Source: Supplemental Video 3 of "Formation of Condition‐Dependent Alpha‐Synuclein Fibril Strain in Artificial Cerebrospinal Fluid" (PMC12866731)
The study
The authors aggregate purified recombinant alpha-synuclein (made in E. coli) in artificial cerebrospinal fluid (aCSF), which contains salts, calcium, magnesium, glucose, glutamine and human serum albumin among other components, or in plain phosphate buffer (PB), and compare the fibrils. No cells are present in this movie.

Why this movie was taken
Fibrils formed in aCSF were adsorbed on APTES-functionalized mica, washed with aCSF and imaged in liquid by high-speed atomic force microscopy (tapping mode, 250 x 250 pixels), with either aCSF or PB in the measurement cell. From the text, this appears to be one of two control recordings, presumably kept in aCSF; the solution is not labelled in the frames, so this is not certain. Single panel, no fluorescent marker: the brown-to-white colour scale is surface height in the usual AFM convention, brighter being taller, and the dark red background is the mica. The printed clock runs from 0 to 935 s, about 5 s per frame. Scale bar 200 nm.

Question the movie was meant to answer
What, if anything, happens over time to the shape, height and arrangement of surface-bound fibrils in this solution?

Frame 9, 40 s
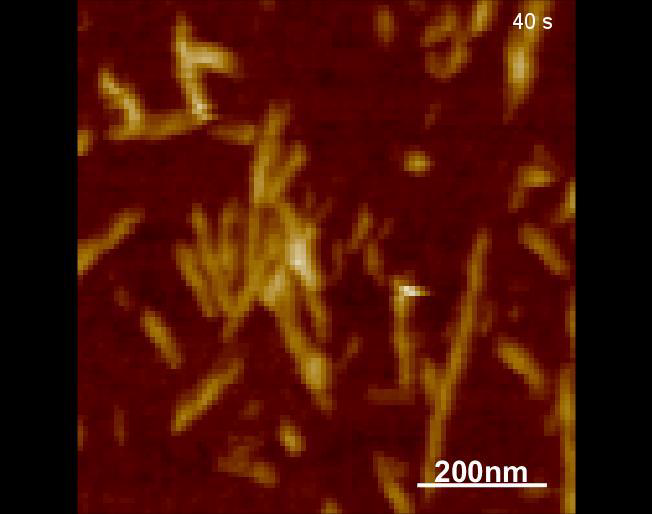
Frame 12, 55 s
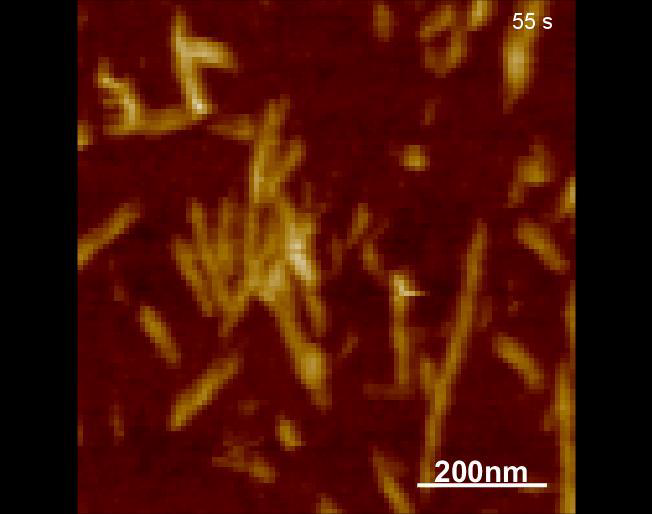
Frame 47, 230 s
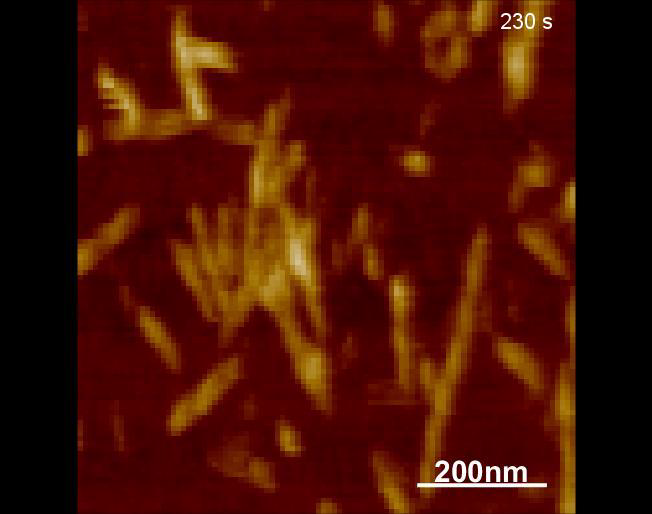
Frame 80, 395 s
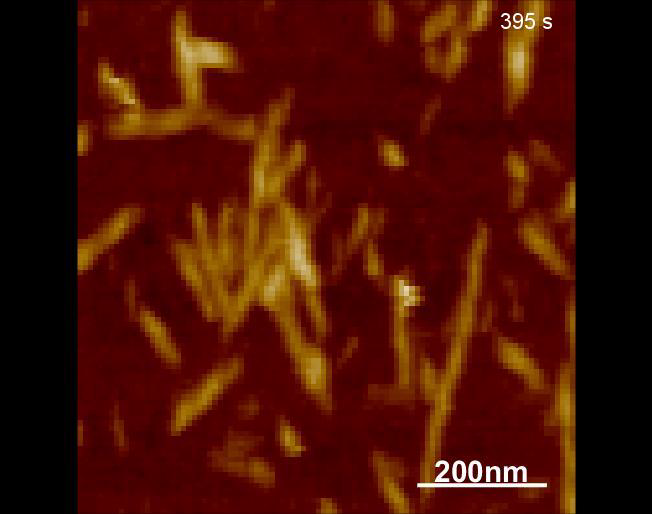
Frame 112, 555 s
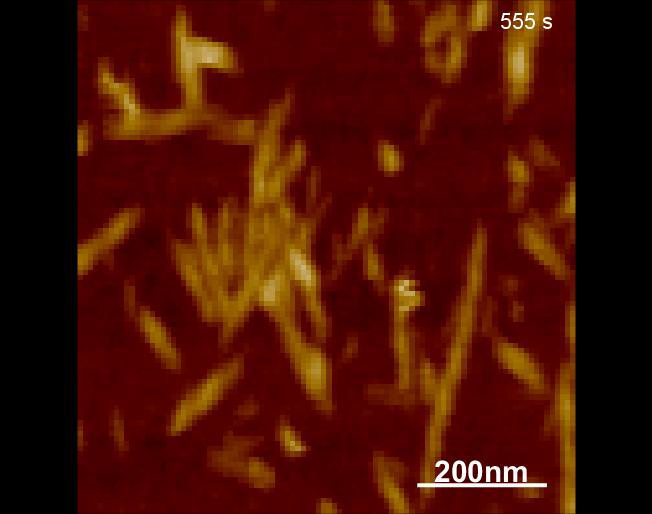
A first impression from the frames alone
A single small particle wavers between two surface states before settling at a site about 40 nm away. Seen: the kymograph band at the old site is steady until about frame 55. It then drops out and returns several times and ends near frame 66. Sheets show the particle compact at 265 s, with a tail toward the new site at 290 and 320 s, and compact and re-oriented at the new site by 345 s. It stays there to the end. Neighbouring rods do not follow. Inference: the particle is a short fibril, oligomer or albumin whose surface contacts fail and re-form in steps, sliding or pivoting rather than desorbing into solution. Tip pushing is a strong alternative, because the elongated look could be one particle caught in two places within a scan.

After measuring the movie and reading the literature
Probe-tip disturbance probably shifted a loose speck
A small speck near protein fibrils really does shift about 40 nm over a minute, but several other loose pieces change at about the same time, just after a rough patch of scanning, so the scanning probe probably pushed it, although that could not be tested directly.

A small isolated object beside an alpha-synuclein fibril clump stays put for over four minutes, shifts during frames 55-68, and remains at its new site. The shift is seen in one particle, once. Its centre moves 39.6 nm left and 8.1 nm up, with scatter of about 1.5 nm at rest, while a neighbouring clump stays within about 4 nm. Its summed signal is roughly constant, so this is probably one object moving over the surface.

The claimed wavering between two states does not hold. In 0 of 13 frames from 55 to 67 is the whole particle at the final site; there are two partial excursions with returns, then a mostly leftward creep. The kymograph's on/off band arises because its line crossed only the old site. The tail is a line-by-line skew, at least 5 nm per row in frames 56, 61, 62, 65 and 66 against 0.9 before, and absent from a stationary clump on the same rows. That is what an object moving while being scanned looks like, though a turning rod cannot be excluded at 8 nm sampling.

Nor is the particle alone. The long rods stay, but the curved pair, branch, clump and hook change at frames 56-60. Image contrast fell just before, at frames 47-54, and was slightly higher afterwards. The preferred explanation is that a scanning disturbance or tip change led to loose pieces being pushed.

That cause is untested. Trace/retrace and amplitude data are absent. A check made for this report weakened it. Three of four gain-and-loss pairs move left, but the hook end moves right. Motion begins after contrast has recovered. Another cluster of changes, frames 118-132, has no detected contrast dip, and contrast does not predict later change in Video 3, with mixed results in Video 4. Spontaneous sliding and a fluid disturbance therefore stay open, and I put tip pushing at about 0.65.

Video 4 is not a second test. It is an overlapping crop of the same recording: 113 of 113 frames match their same-numbered partners. The two control videos thus come from one scan. Videos 1 and 2 show other fields and were not scored.

The paper says only that controls showed no significant changes. Its HS-AFM figure panel, 4E, shows another field, and the supplement text has no HS-AFM. Tip disturbance of held molecules and distortion of moving objects are documented. What remains is one more instance, useful mainly as a caution in reading the controls.

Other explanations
(a) Spontaneous contact failure and re-forming (thermal sliding or pivoting on APTES), about 0.2. For: returns at 57 and 59-60, conserved signal, changes also occur without contrast dips, no significant direction bias. Against: clustering with other objects' changes after the contrast episode and line-by-line skew. (b) A common chemical or flow disturbance in the 100 uL cell, about 0.12. For: field-wide cluster, contrast episode just before. Against: none is described. The skew shows only that the object moved while it was scanned, so it does not exclude this. (c) Pure image artefact (drift, scanner glitch, tip change), about 0.02. Against: clump steady within about 4 nm, permanent move. (d) A rod pivoting: aspect goes from 1.1 to as much as 2.5 and settles at 1.5. This may be part of the motion under any cause; 8 nm sampling cannot separate it. (e) Desorption with a different particle arriving, about 0.01: intermediate positions are seen.

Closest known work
Nearest: PMC7496922 (opened). HS-AFM scanning breaks streptavidin-biotin binding on DNA origami depending on line rate, with lateral forces suspected. Same: the tip can disturb held molecules. Differs: scan settings varied, unbinding not sliding, another system. What is left as new: only one instance in alpha-synuclein on APTES-mica, with cause untested. PMC3045926 (opened): model of tapping-mode pushing of particles with direction set by line spacing; it predicts motion across the fast axis at small spacing, whereas here it is mainly along it, so it does not support the direction argument. PMC10077026 (opened): review; objects that move during a raster scan are distorted, as seen here. PMC2951901 (opened): HS-AFM of lithostathine fibrils, where tip influence on sliding was considered and reported as never observed.

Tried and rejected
Drift as cause: rejected. Duplicated frames: none. Video 4 as an independent repeat: rejected, same recording; the first identity test without drift allowance gave 83 of 113, the corrected one 113 of 113. Two-state hopping: rejected. 'All relocating objects move left': rejected on checking, 3 of 4, the hook end goes right. Contrast dips predicting change frame by frame: not supported in Video 3, mixed in Video 4. Slow-scan direction: could not be determined. Colour sum is a height proxy only; no absolute heights claimed. Video 2 not scored.

